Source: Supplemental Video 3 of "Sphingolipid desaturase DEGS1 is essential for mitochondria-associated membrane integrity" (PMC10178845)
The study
The authors use cells and tissue from patients with mutations in DEGS1, which converts dihydroceramide to ceramide and whose loss causes a hypomyelinating leukodystrophy, to ask where the enzyme sits and what its loss does to mitochondria and lipids.

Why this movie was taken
It is one of two patient examples, paired with two control movies (Videos 1 and 2). Living primary skin fibroblasts from a DEGS1 patient are stained with MitoTracker (mitochondria) and imaged in 3D by confocal microscopy. There is one panel. The first frame shows the stain in red; the last shows a computed surface in which disconnected mitochondria have different colours, so colour there marks separate objects, not different stains. The methods give one image every 16 min for 4 h; this movie covers about 1 h (printed clock 0:00:00 to 1:04:10), so many video frames probably repeat or re-render few time points. Scale bar 10 µm.

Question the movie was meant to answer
What is the shape and connectedness of the mitochondria in these cells, and does the number of separate mitochondria change over time?

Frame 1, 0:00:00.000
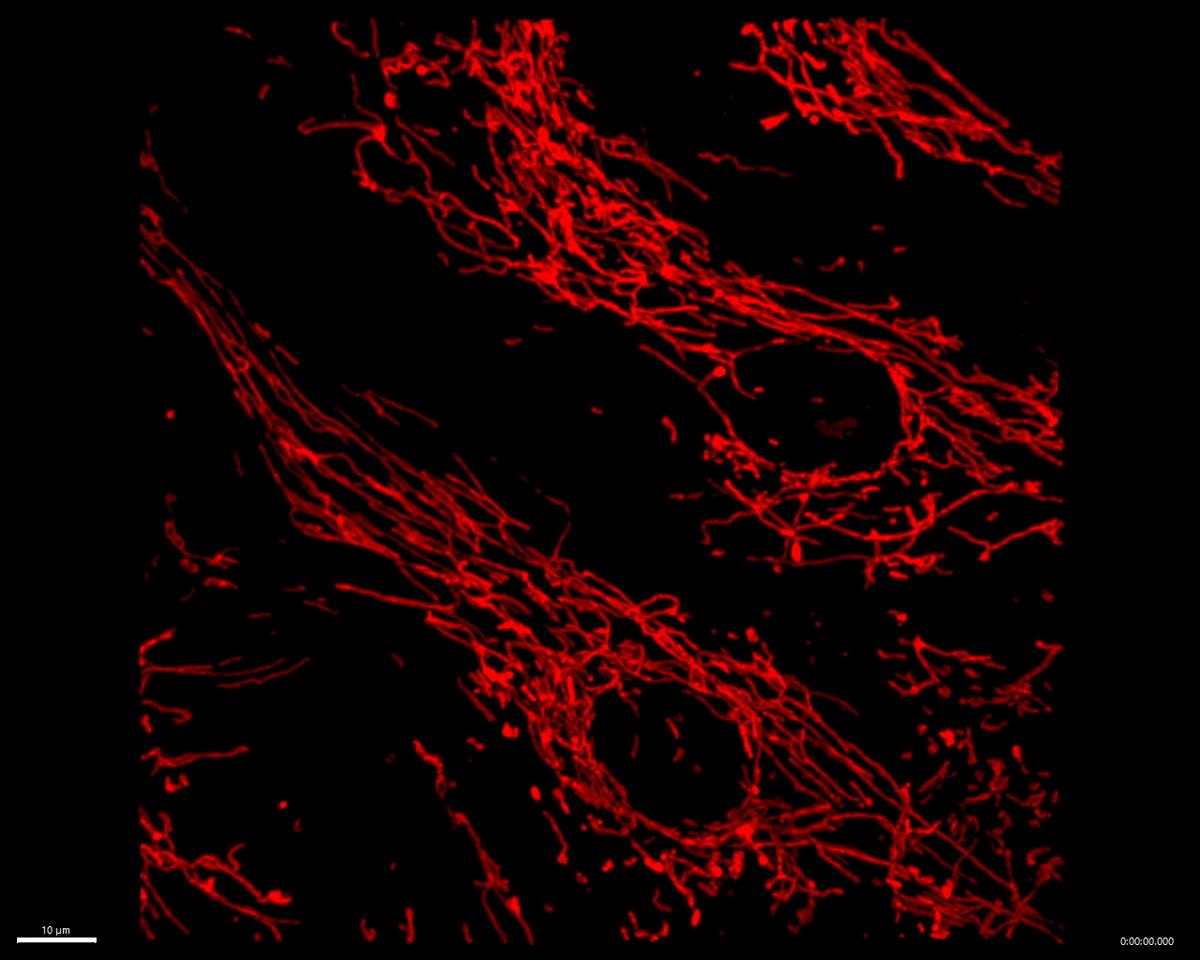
These patient fibroblasts keep their mitochondria as long, branching tubules that fusion joins (mitofusins on the outer membrane, OPA1 on the inner) and DRP1 cuts, often where the ER wraps the tubule. Motors carry them along microtubules. DEGS1 normally makes ceramide by desaturating dihydroceramide in ER membranes, so its loss could alter the lipids of ER-mitochondria contacts and tip the balance between fusion and fission. The movie tests this by following how many separate mitochondria exist over about an hour.

At the start, the two best-seen cells hold mostly filamentous networks. Their tubules run in parallel along the cell's long axis, probably following microtubules, and crowd around the nuclei, which show as oval unstained spaces. Branches, a loop and a few bulbous swellings interrupt the tubules, while short rods and dots lie at the cell margins and dominate one patch beside the lower cell, perhaps part of a neighbour. So the network is mixed, not uniformly fragmented. MitoTracker dyes generally need membrane potential to load, so these mitochondria were probably energised when stained, though intensity here is no measure of it. Tubules that cross in the dense bundles may not be joined, and one time point cannot show whether the short pieces arose by recent fission; that needs the 3D segmentation and the control cells.

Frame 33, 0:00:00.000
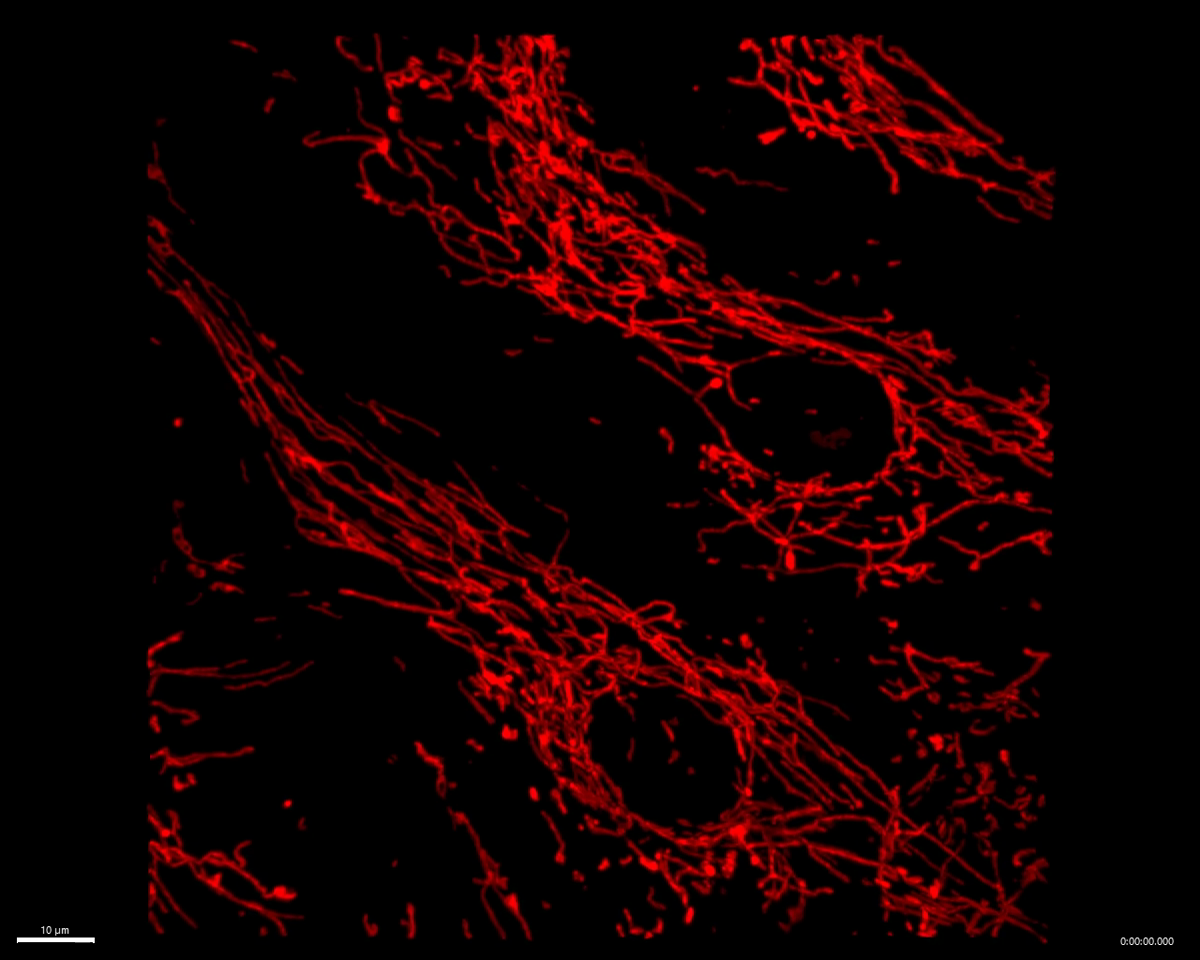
The mitochondria have not visibly changed, because the clock still reads zero and this is the same moment of the same living cells, shown slightly smaller and shifted. Every tubule, branch and short rod keeps its neighbours, including the swollen tubule end beside the upper nucleus and the loop above the lower one. So no fusion, fission or motor-driven transport can be read here, and the stability says nothing about how dynamic this patient's network is.

The same volume does qualify one point: the nuclear outlines are not entirely empty. A few short mitochondria lie within both ovals; since mitochondria do not enter the nucleus, these probably sit in the thin cytoplasm above or below it. A fainter patch within the upper nuclear outline may be nonspecific dye, perhaps in a nucleolus, or blur from another depth. Whether the rods there are truly separate pieces still depends on the 3D surface.

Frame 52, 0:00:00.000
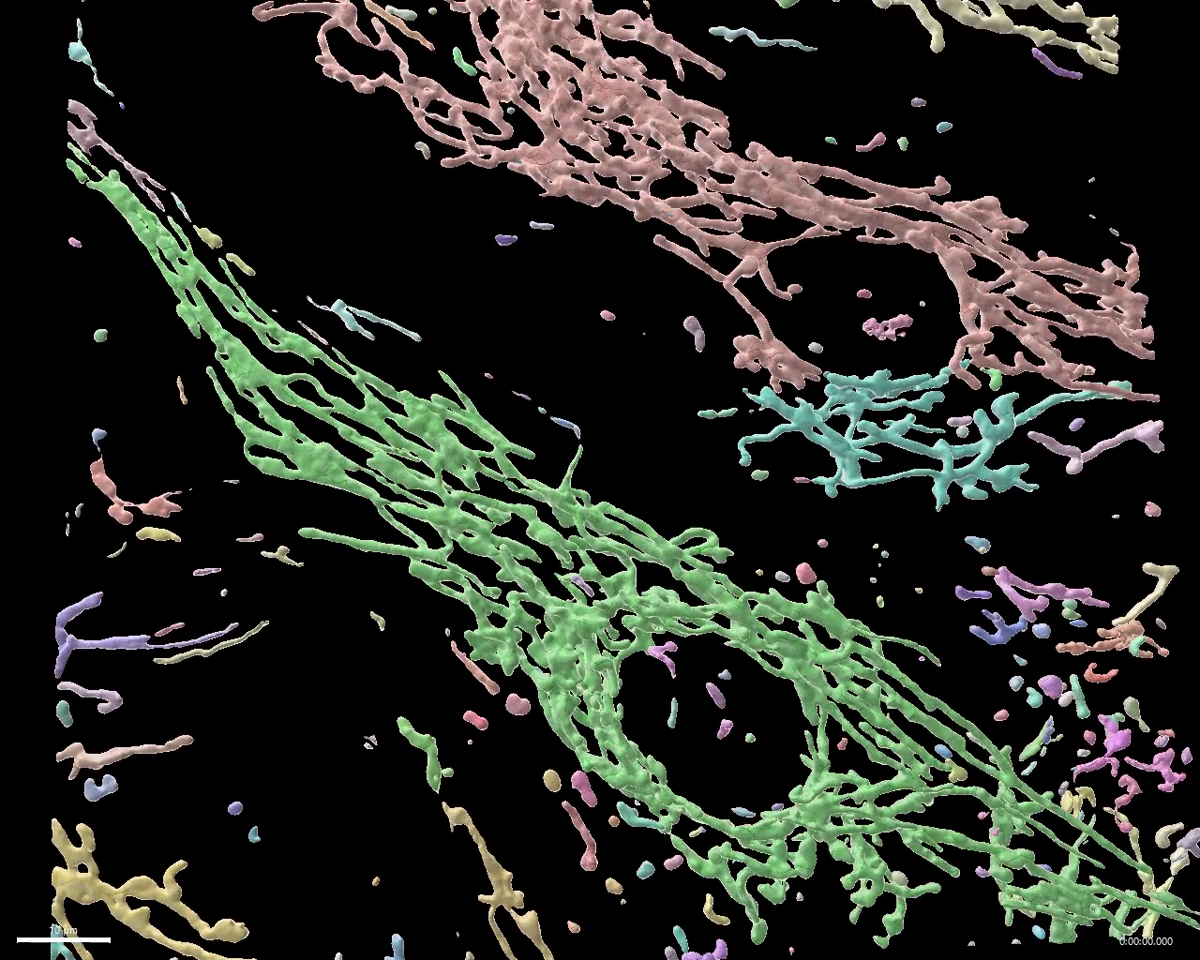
The mitochondria have not moved or remodelled, since the clock still reads zero. The computed surface now offers a first reading of their connectedness. Nearly all the lower cell's mitochondria form one object, from its tapering end to around the nucleus, while the upper cell has one large network plus a smaller branched one beneath its nucleus. If real, such continuity would let fused mitochondria share matrix contents and membrane potential. The patch beside the lower cell instead resolves into many short, separate pieces, supporting the earlier view of a mixed population.

Neither reading is exact: the surface is thicker than the stained tubules and probably merges neighbours that only touch, whereas the break beneath the upper nucleus lies where the stain looked almost continuous. The faint patch within that nucleus is also counted, though it may not be mitochondrial. This is a starting count, not evidence of fission or of a DEGS1 effect.

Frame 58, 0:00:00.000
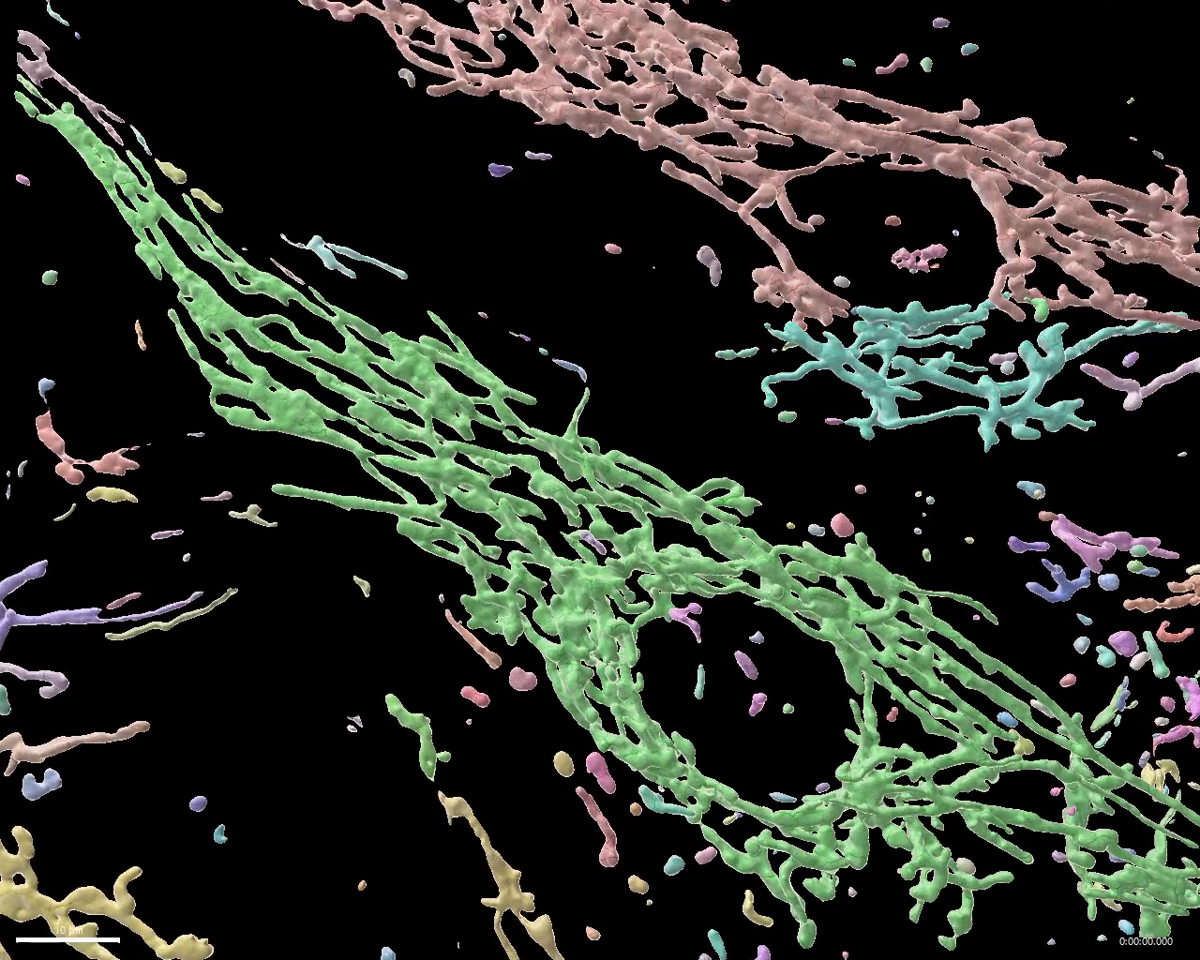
The mitochondria have not fused, divided or moved, because the clock still reads zero and the view has only been enlarged. Each network and fragment keeps its identity and its neighbours, including the break between the upper cell's main network and the smaller one beneath its nucleus, so this patient's rates of fusion and fission remain unmeasured.

The closer view does refine the starting count. At the far end of that smaller network, a tubule reaches a long process of the main network and appears to overlap it, yet the two are scored as separate. They probably pass at different depths or only come close, so the surface does not merge every pair of tubules that cross. Some separate pieces, especially the branched ones along the side of the field, are cut off by the edge of the imaged volume. These may belong to longer networks in neighbouring cells, so they should not be read as products of fission.

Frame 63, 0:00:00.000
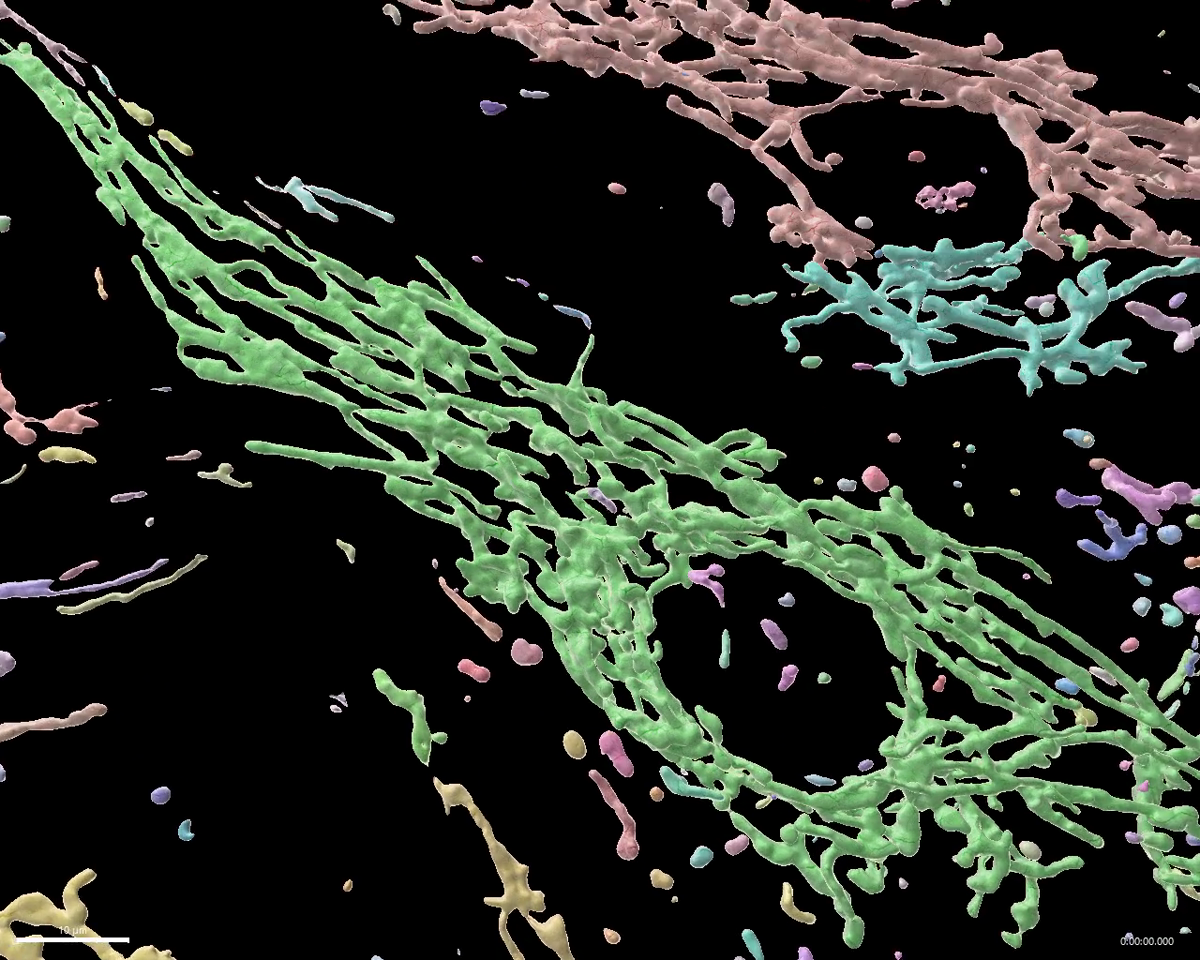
These mitochondria have not remodelled: the clock still reads zero, and every network and fragment keeps its branches and neighbours while the view enlarges and tilts slightly. Fragments at the field's margins have only passed out of view, so the smaller number visible does not mean that they fused.

The scale bar does make one point about connectedness clearer. The single object in the lower cell runs for more than 100 µm, from the cell's tapering end past its nucleus, whereas most separate pieces nearby are only a few micrometres long. In other cultured cells, photoactivated matrix proteins often spread through only part of a network that looks continuous, so this object probably contains several mitochondria packed side by side. A division inside such a bundle could leave the count unchanged, so the isolated rods and the small branched network beneath the upper nucleus should be the more reliable places to look for fusion or fission once time advances.

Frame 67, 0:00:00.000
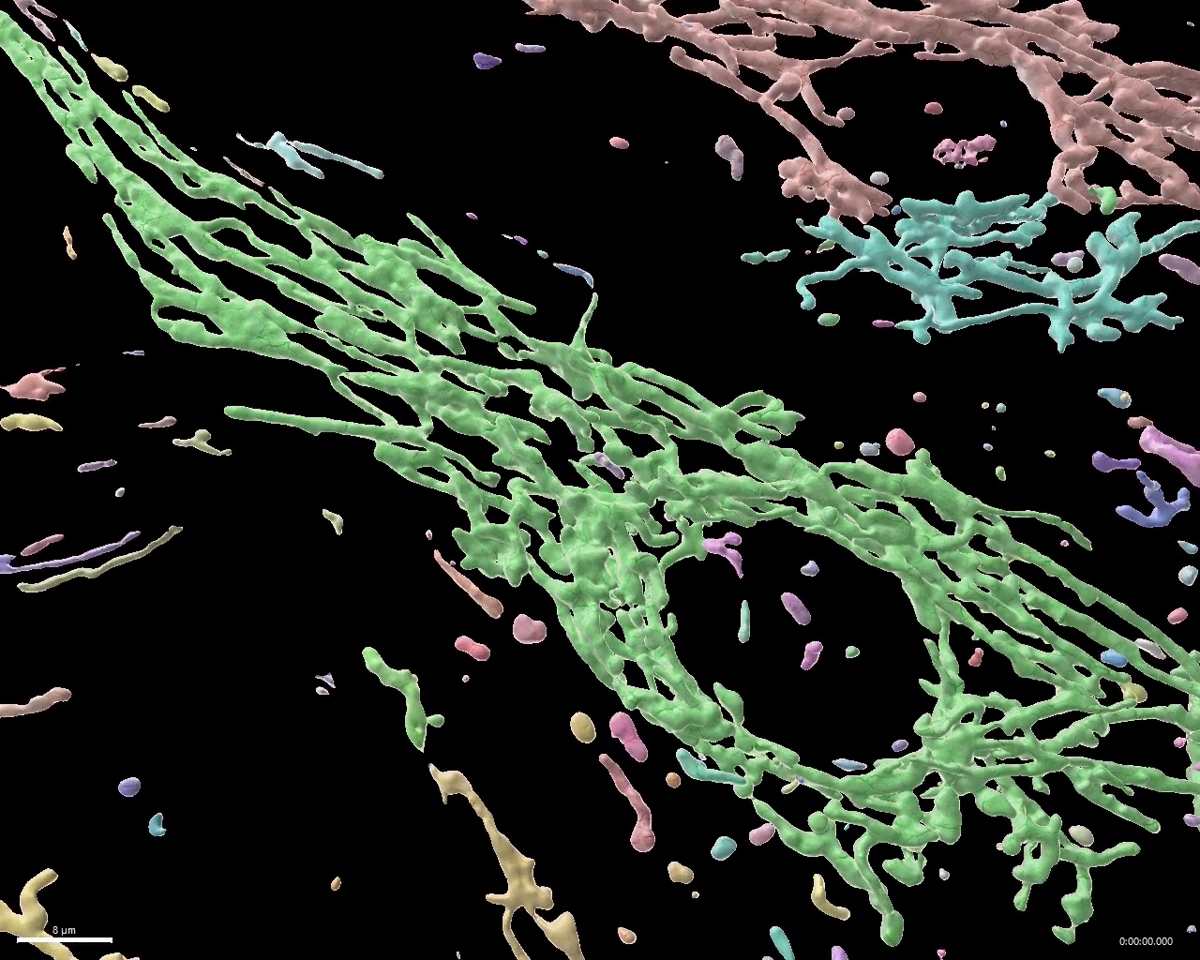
The mitochondria have not divided, fused or moved, because the clock still reads zero and the same networks and fragments are only enlarged and tilted further.

The tilt shows more clearly a small separate piece in the gap between the upper cell's main network and the branched one beneath it. It could be a free fragment, or the visible part of a thin connecting tubule too faint for the surface to follow, so this break remains an uncertain fission site.

Several dots between the two cells are only about 0.5–1 µm across. They may be very small mitochondria or stray signal, yet each counts as much as the lower cell's network of over 100 µm. The number of objects can therefore be high while most mitochondrial volume stays in networks, so the later count should be read alongside object size.

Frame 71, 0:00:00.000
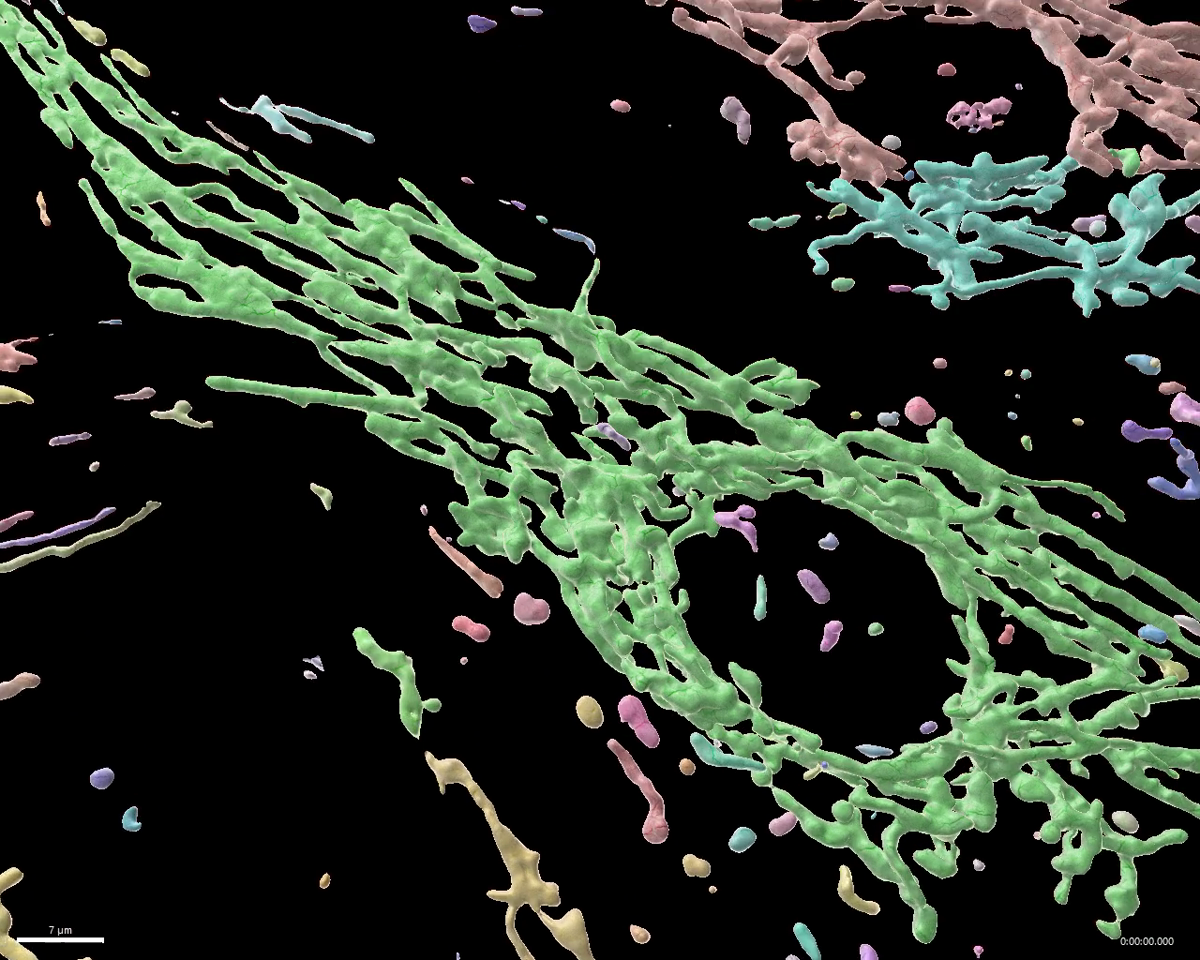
The mitochondria have not fused, divided or moved: the clock still reads zero, and every network and fragment keeps its shape and neighbours as the view enlarges slightly.

The closer view does pick out one more ambiguous break. On the side of the lower cell facing the upper one, a short side branch leaves the network, and its tip almost meets the end of a separate piece about 3–4 µm long. Several smaller pieces continue in line beyond it, spanning roughly 10 µm in all. They could be one thin tubule whose dimmer stretches fell below the surface's threshold, or separate mitochondria lying along a shared microtubule track, perhaps after earlier fission. In the first case, one tubule attached to the network is being counted as several objects. If the pieces later join or separate here, the raw stain should be checked before calling it fusion or fission.

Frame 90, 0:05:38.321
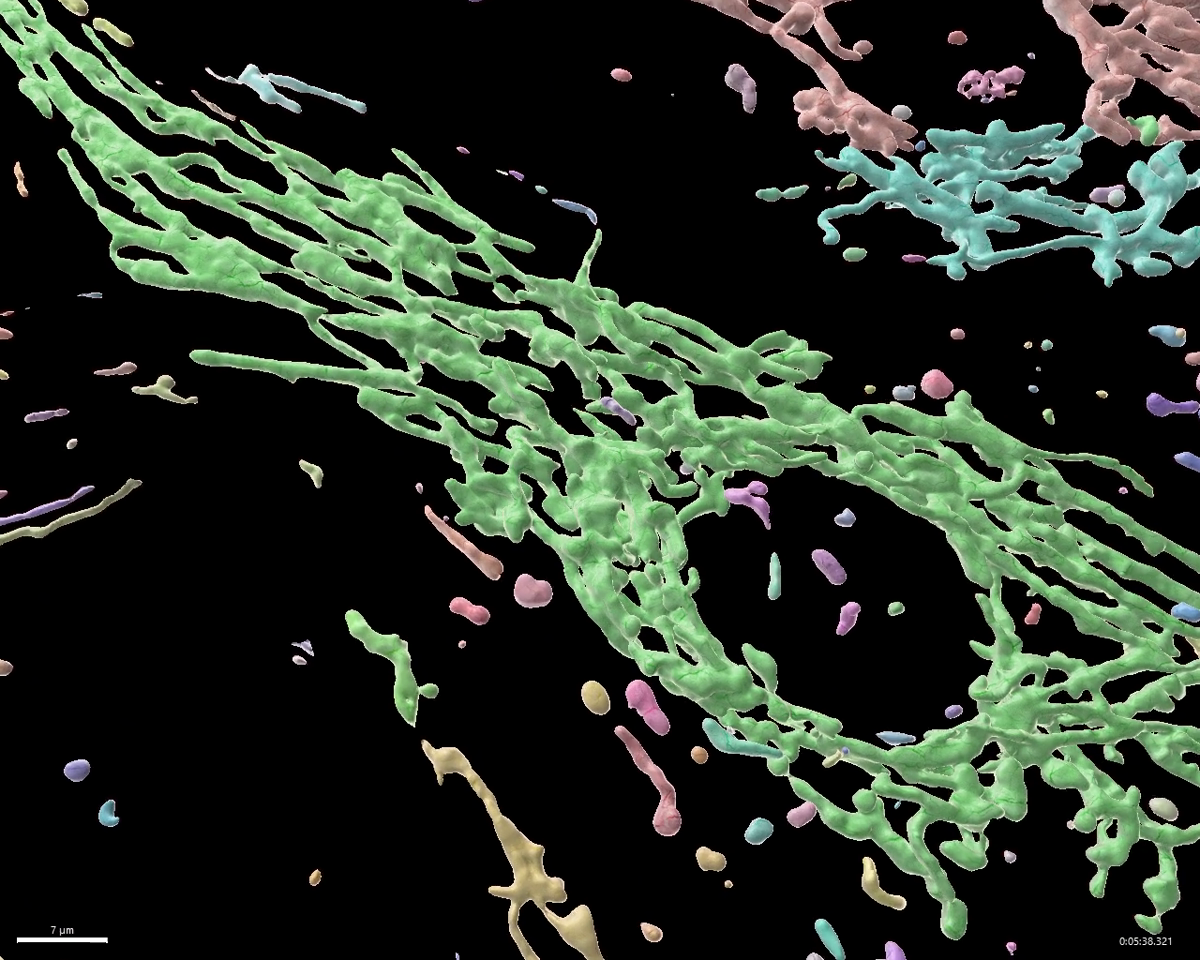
The mitochondria show no fusion, fission or transport, although the clock has now advanced to 5 min 38 s. Every network and fragment keeps its outline and neighbours, including the break beneath the upper nucleus, the broken line of pieces beside the lower cell and the tiny dots between the cells.

This is probably not real stillness. In other living fibroblasts, tubule tips bend and slide within seconds to minutes as motors and microtubules move them, so even a network that was not dividing should look slightly different by now. With volumes taken about every 16 min, the clock is probably running between samples while the first volume is still shown. The next real comparison should come near 16 min.

That spacing also limits the answer: a mitochondrion can divide and refuse within minutes, so changes in count will report the net balance of fusion and fission, not how often either occurs.

